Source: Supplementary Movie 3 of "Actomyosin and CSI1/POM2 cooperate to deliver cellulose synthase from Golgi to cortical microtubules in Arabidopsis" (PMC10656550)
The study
The authors use live-cell imaging of Arabidopsis seedlings to ask how cellulose synthase, the enzyme complex that makes cellulose at the plasma membrane, leaves the Golgi. They follow STELLO (STL) proteins, Golgi proteins needed to assemble the complex, which are also found at some small intracellular compartments.

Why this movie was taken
It compares STL2 with an established Golgi marker in the same cell. Green is GFP-STL2; magenta is SYP32-mCherry (SYP32-mCh), a cis-Golgi marker; overlap looks white. Unless otherwise specified, the paper images epidermal cells near the base of 4-day-old dark-grown hypocotyls, where growth has ceased; no drug treatment is mentioned for this movie. Single merged panel, 14 frames, clock from 0 to 26 s, so about 2 s apart. The caption gives a 3 µm bar, but none is evident in the first and last frames. Yellow arrowheads in the first frame point to some of the labelled bodies. The exact genetic background of this line is not stated.

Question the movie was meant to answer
How do the distributions of GFP-STL2 and the cis-Golgi marker compare, on the Golgi bodies and on any structures connected to them, as they move and change shape over time?

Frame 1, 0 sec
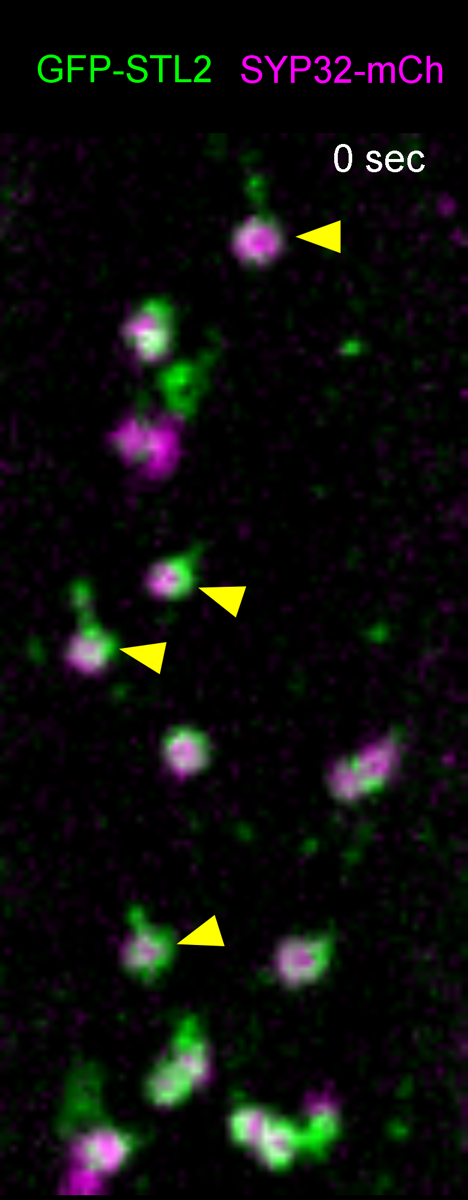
The cortical cytoplasm of this hypocotyl cell holds many separate Golgi stacks. In plant cells generally, cargo enters each stack at the cis face and leaves from the trans side, while myosin carries the stack along actin. STELLO proteins help assemble cellulose synthase complexes in the Golgi, before delivery to the plasma membrane. SYP32, a membrane-fusion SNARE, marks early cisternae, so STL2 without SYP32 marks membrane that is probably later in the stack or beyond it. The movie asks whether such membrane stays attached to the Golgi as it moves.

At this moment most stacks carry both proteins, but the two are not distributed alike. In the middle arrowed stack, STL2 is offset to one side of the SYP32-rich part, as expected if it reaches into more trans cisternae. From that side the stack extends a short, tapering STL2 projection with little SYP32. Its neighbour bears a longer stalk ending in a bead, and the uppermost arrowed stack has a faint tail with a small body near its end. These look like tubules drawn out from the Golgi, though one frame cannot show whether they are growing, retracting or about to detach. Small STL2 puncta also lie free of any stack. The adjacent STL2-only and SYP32-only bodies could be one fast stack that moved between channel exposures.

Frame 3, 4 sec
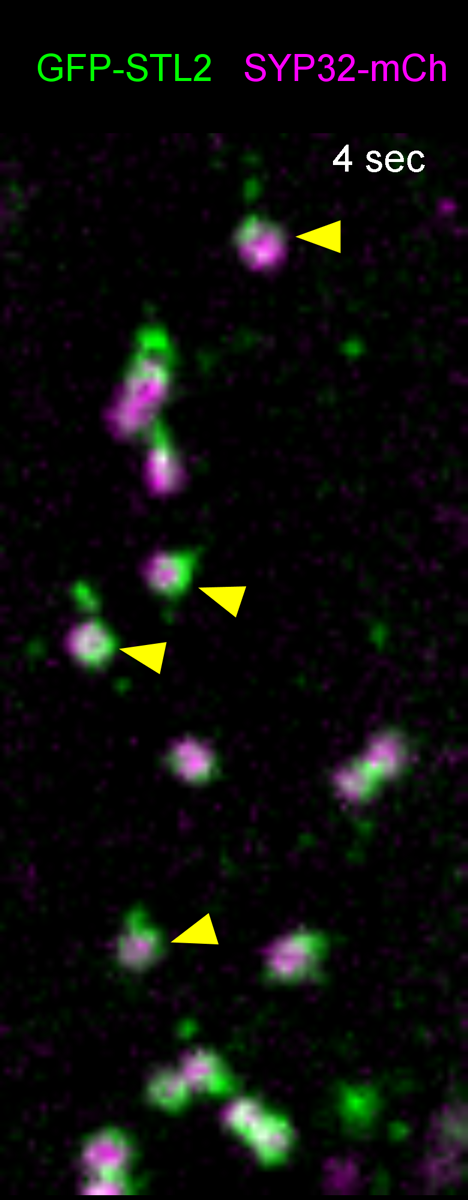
The arrowed stacks stay nearly in place and keep their STL2-rich extensions for 4 s, so these look like real attached membrane, not a by-product of fast travel. The middle stack's tapering projection persists. Its neighbour's beaded stalk tilts, but the link to the bead stays continuous and dims only slightly at 4 s, so nothing here shows release. The lowest arrowed stack's projection broadens, then narrows again.

In the upper cluster, the top stack moves nearly one stack diameter away, yet its STL2 stretches back almost to where its edge lay at 0 s and ends in a faint, thin strand by 4 s. A tubule may be starting to be pulled out from a held tip, although channel lag could widen the offset.

In the lower stack pair, one member draws back from where its STL2 projection had reached. By 2 s an STL2 punctum without SYP32 sits at the former tip, and it stays there at 4 s. This probably reflects detachment of post-cis membrane, although a hidden thin tether or a punctum already there is possible.

The split STL2-only and SYP32-only bodies at 0 s are replaced by two stacks carrying both proteins, which supports sequential imaging of moving stacks. A similar split now appears near the lower edge, so trailing STL2 on fast stacks is weaker evidence of tubules.

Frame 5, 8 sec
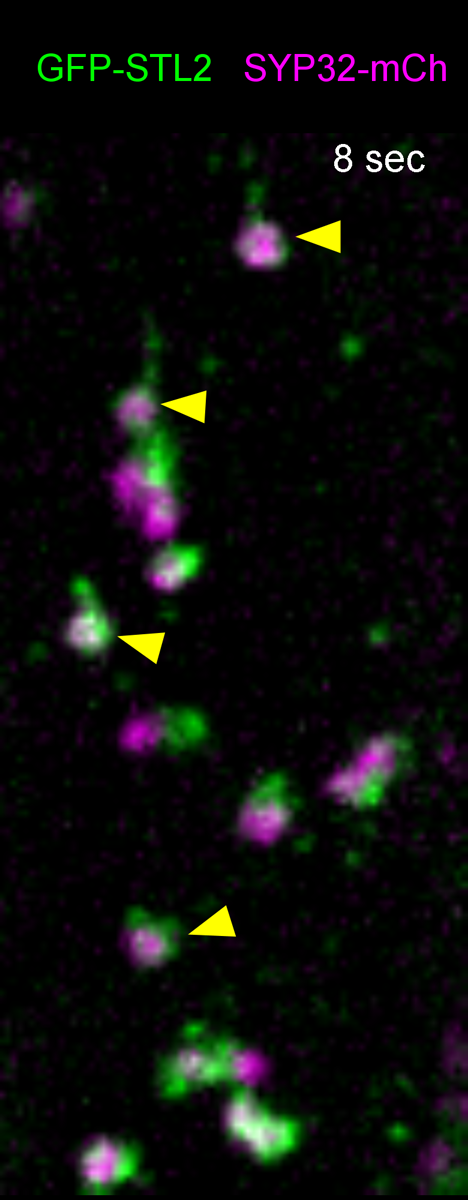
Golgi stacks now move while the far ends of their STL2-rich extensions stay almost still. In the upper cluster, the faint strand behind the moving top stack lengthens by 6 s, and by 8 s one stack lies clear with a long, thread-like STL2 tail that has little SYP32. The tip remains close to where that top stack's edge lay at the start, so the thread was probably drawn out as the stack moved away. The stacks overlap at 6 s, so which of them bears the thread is not certain.

The beaded stalk has not released: its link thickens and stalk and bead form one continuous projection. Its stack moves toward the bead, which hardly shifts, so the stalk shortens. At the lower pair, the free punctum stays put while a stack touches it at 6 s, leaving its detachment from a stack uncertain.

One stack makes a rapid run, its two markers separating by more than two stack diameters at 6 s. By 8 s its SYP32 has turned back by about half a diameter, with an STL2 cap on the side it is leaving. Channel lag after a reversal can explain that cap, so it is not good evidence for a separate STL2 domain.

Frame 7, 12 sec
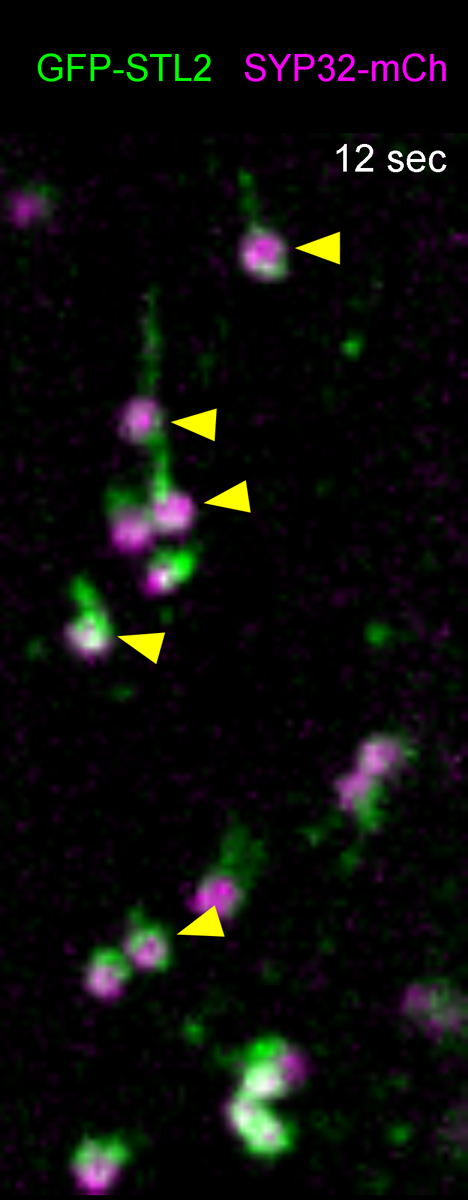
A narrow STL2 tubule with little SYP32 now joins the evidence for attached post-cis membrane. In the upper cluster, a broad STL2 patch at 8 s narrows into a stalk on the newly arrowed stack by 12 s, reaching the edge of the stack above. Whether the two fuse or merely overlap cannot be told. The upper stack's thread lengthens: the stack drifts away while its faint tip stays put or advances slightly, so the tubule is probably being drawn out between a moving Golgi and an anchored tip. The beaded stalk persists on a nearly still stack.

Near the lower cluster, a stationary STL2 punctum, probably the one followed earlier, touches a stack at 8 s and lies free from 10 s. Stacks apparently meet and leave it, so this is not clear budding.

A fast stack, its SYP32 streaked well ahead of its STL2 at 10 s, apparently stops beside the lowest arrowed stack with the markers largely reunited, confirming that the wide separation was sequential-imaging lag.

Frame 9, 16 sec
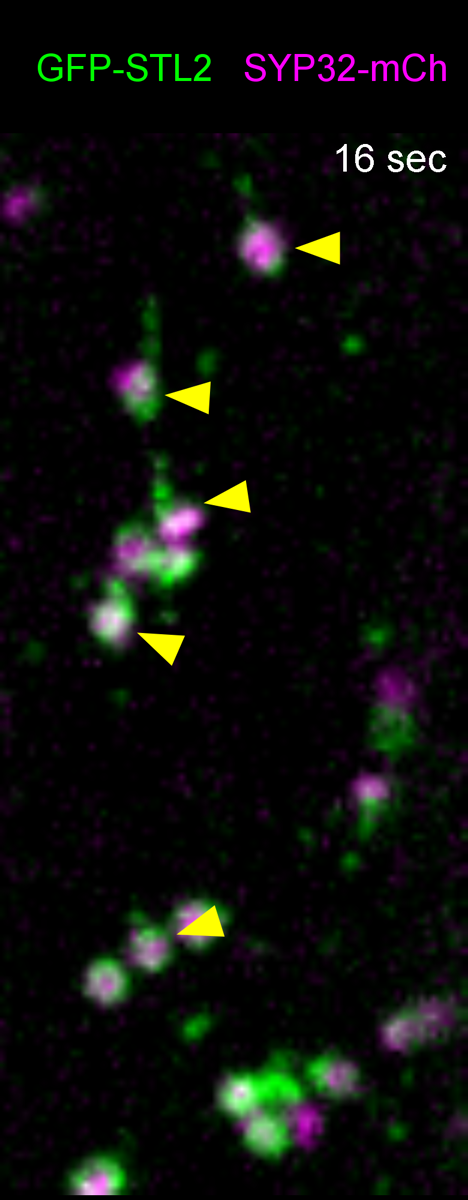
The length of the STL2 tubule now follows the movement of its Golgi, which supports an anchored tip. The upper threaded stack reverses and moves back toward its tip; the tip barely shifts, so the thread shortens. Something outside the stack, perhaps endoplasmic reticulum, cytoskeleton or plasma membrane, may hold it, though the movie labels none of these.

As that stack leaves, the stalk of the stack below does not follow. It ends freely by 14 s and persists at 16 s, narrower and faintly beaded, so the 12 s contact was probably overlap or brief touching rather than a stable fusion. The stack with the beaded stalk drifts sideways and its bead moves with it, on a shorter but attached stalk, so not every tip is fixed.

At the uppermost stack, the tail thins at 16 s between the body and a brighter STL2 bead near its tip. A faint strand still joins them, about as faint as the thinnest link seen earlier on this tail, so the bead has not separated. In the lower half, a stack settles beside the arrowed one and its trailing STL2 patch collapses onto the body, as expected for imaging lag.

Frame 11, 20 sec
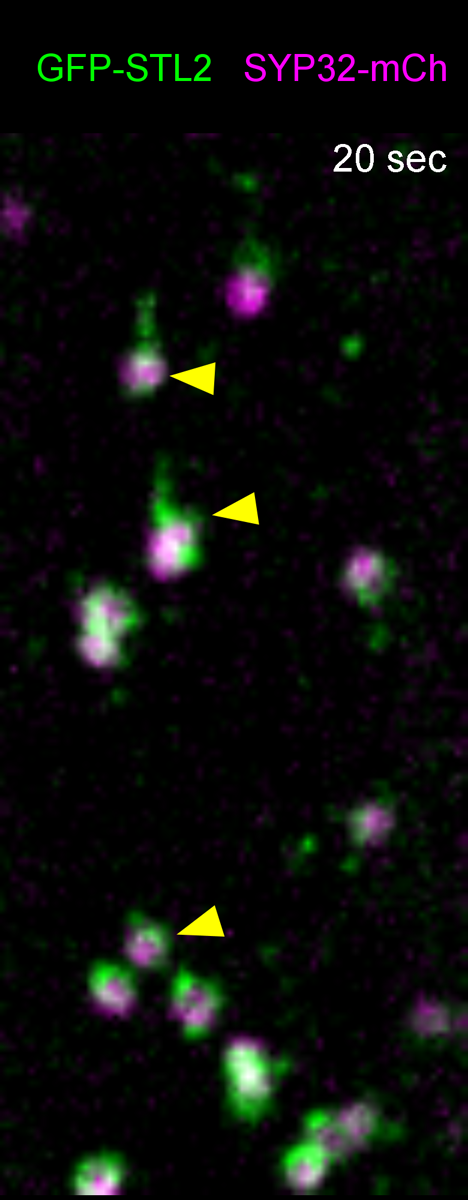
The uppermost Golgi now probably leaves post-cis membrane behind. As this stack moves away, the STL2 punctum at its tail tip stays put and stays as bright. A faint strand still joins punctum and stack at 18 s, but by 20 s the widened gap holds no STL2 link above background, although tails this thin were detectable in every earlier frame. Rupture between 18 and 20 s is therefore the likeliest reading, though a tether too thin to detect cannot be excluded. The broad STL2 patch behind the stack could be channel lag.

The threaded Golgi moves closer to its nearly fixed tip and the thread shortens, so stalk length again follows stack movement. The stack below may show the reverse, its stalk a little longer at 20 s with the tip in place, but another stack is merging with its body, so this is weaker evidence for a second anchored tip.

A fast stack sweeps over a free STL2 punctum and stops beyond it, its markers reunited. The punctum was visible before the pass and is still there after it, so it was neither shed nor carried off. In the lower half, another stack settles over the long-tracked punctum, hiding it.

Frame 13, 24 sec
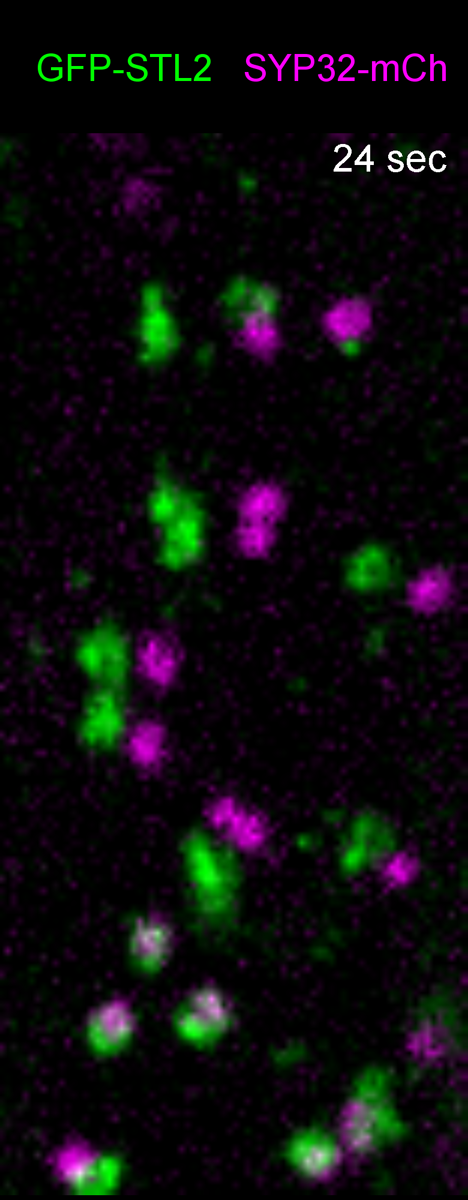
The Golgi stacks keep their STL2-rich extensions, but the wide marker split at 24 s is not STL2 leaving SYP32 membrane. At 22 s the markers are mostly reunited. At 24 s SYP32 is offset sideways from STL2 by an amount that grows steadily toward the upper cluster, with almost none at the lower arrowed stack. Many bodies shifting together, like a rotation of about 8°, probably means the sample or cell moved between channel exposures; a surge of cytoplasm is less likely.

The STL2 channel alone still shows the threaded Golgi nearing its almost fixed tip, its thread shortening into a stubby taper, while the stack below keeps its thin stalk. The uppermost stack's trailing patch gathers onto its body at 22 s, as channel lag predicts. Its distant punctum holds its place and brightness at 22 and 24 s with nothing between them, which strengthens the case that this tail tip broke off.

In the lower half, one stack runs rapidly past the arrowed group. A faint STL2 spot that touched it at 20–22 s stays behind. The spot was already beside that stack at 18 s, so whether the stack ever released it is unknown. The long-tracked punctum lies more than a stack diameter away, still covered by the settled stack.

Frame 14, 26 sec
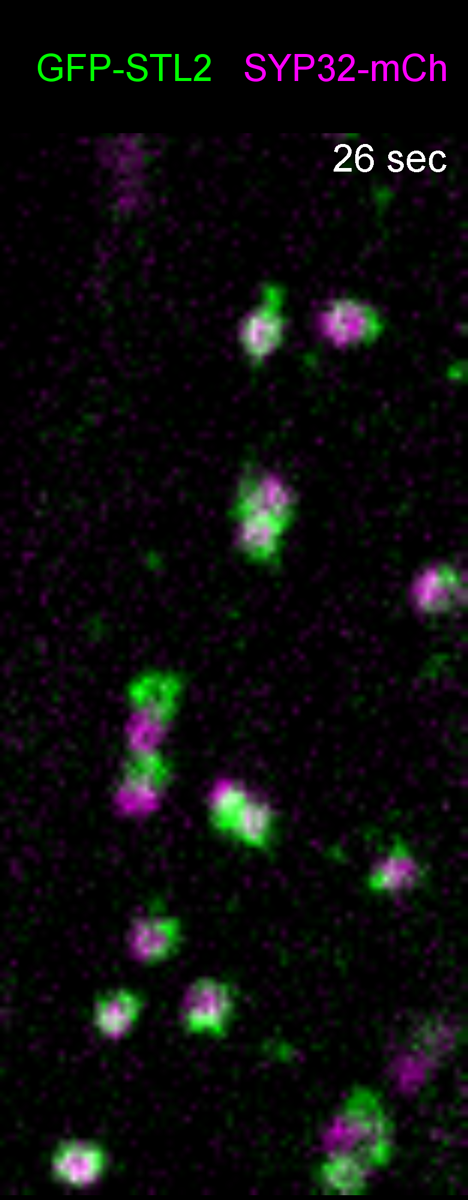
The STL2 and SYP32 signals come back together on most Golgi stacks, settling the 24 s split: STL2 now lies where SYP32 already was at 24 s. Free STL2 puncta have turned with the stacks through about 8°, a shift that is large in the upper cluster and almost nil at the lower stacks. A lasting rotation of the cell or sample between exposures, with STL2 imaged first, explains this; sorting of STL2 away from the cis-Golgi does not.

The STL2 punctum left by the uppermost Golgi is still present, faint and well apart from its stack, at the place this rotation predicts. It has thus outlasted the visible link by several seconds.

With the field settled, several stacks show an STL2 rim around or beside a SYP32 core, as expected if STL2 extends past the cis cisternae. One uppermost stack, probably the threaded one, keeps a short, bead-tipped STL2 projection lacking SYP32, so this attached membrane survived the shift. The thin stalk on the stack below is no longer clear; that could be retraction, loss or a change of focus.

In the middle, a pair of stacks runs downward with STL2 trailing SYP32, again imaging lag. Beside it, the elongated STL2 body of 24 s resolves into two abutting stacks, not a tubule.

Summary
Golgi stacks in plant cells receive cargo at the cis face, pass it toward the trans side and travel on actin. Here most stacks carry STL2 with SYP32, but STL2 extends beyond the SYP32-rich part as tapering, thread-like or beaded projections, probably tubules of later Golgi or post-Golgi membrane. A beaded stalk keeps its link throughout and shortens by 8 s as its stack nears the bead. One thread appears by 4–6 s as a stack moves away from a nearly fixed tip, reaches about two stack diameters at 12 s, then shortens to 24 s as the stack returns. The uppermost stack keeps a faint link to its tail tip until 18 s. By 20 s the link is gone and the tip remains as a punctum, probably by rupture. Fast stacks show marker splits that close when they stop, as expected if the channels are imaged in turn. At 24 s the cell or sample turns by about 8° between exposures, splitting the markers across much of the field; by 26 s most realign.

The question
The movie answers this largely. STL2 and SYP32 share Golgi bodies but not the attached projections. Along the upper thread, STL2 averages roughly 40–50% of its peak on the stack, whereas SYP32 is under 10% and close to background. The best evidence comes from slow stacks: the arrowed stacks at 0–8 s, the upper thread at 8–22 s and the short beaded projection at 26 s. These extensions stretch, shorten and move with their stacks. Splits on fast stacks, and the 24 s frame, do not count as evidence. One projection probably detaches, at the uppermost stack between 18 and 20 s, though a tether too thin to see is possible. No later marker is present here, so this movie cannot say whether projections are trans-Golgi or trans-Golgi network (TGN). In earlier work STL proteins co-localised partly with a trans-Golgi marker but poorly with TGN markers (PMC4906169), and a companion movie of this study shows a tail lacking the TGN marker SYP61.

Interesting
First, some projection tips stay nearly fixed while their Golgi moves, so tubules may be drawn out by tethering outside the stack. I am fairly confident, from the thread and the uppermost tail, with weaker support from two stalks. Microtubules are the leading candidate: the authors' companion movies, with actin and microtubules labelled, report tail ends held at microtubules while the Golgi moves along actin, and show a tail shortening when its Golgi reverses. Depolymerising actin or microtubules separately in this line would test it here.

Second, some free STL2 puncta hold position until the 24 s rotation while stacks touch or cross them. They could be anchored cellulose synthase carriers exchanging material with passing Golgi. The stillness is certain at this resolution; exchange is a guess. Labelling cellulose synthase and microtubules, and photoactivating STL2 on a stack, would test both.

Third, STL2 often forms a rim around a SYP32 core, notably at 20 and 26 s. STL2 may favour cisternal edges, where tubules could arise, or simply wider later cisternae seen face-on. Confidence is low at this resolution; super-resolution imaging with medial and trans markers, or immunogold electron microscopy, could distinguish them.

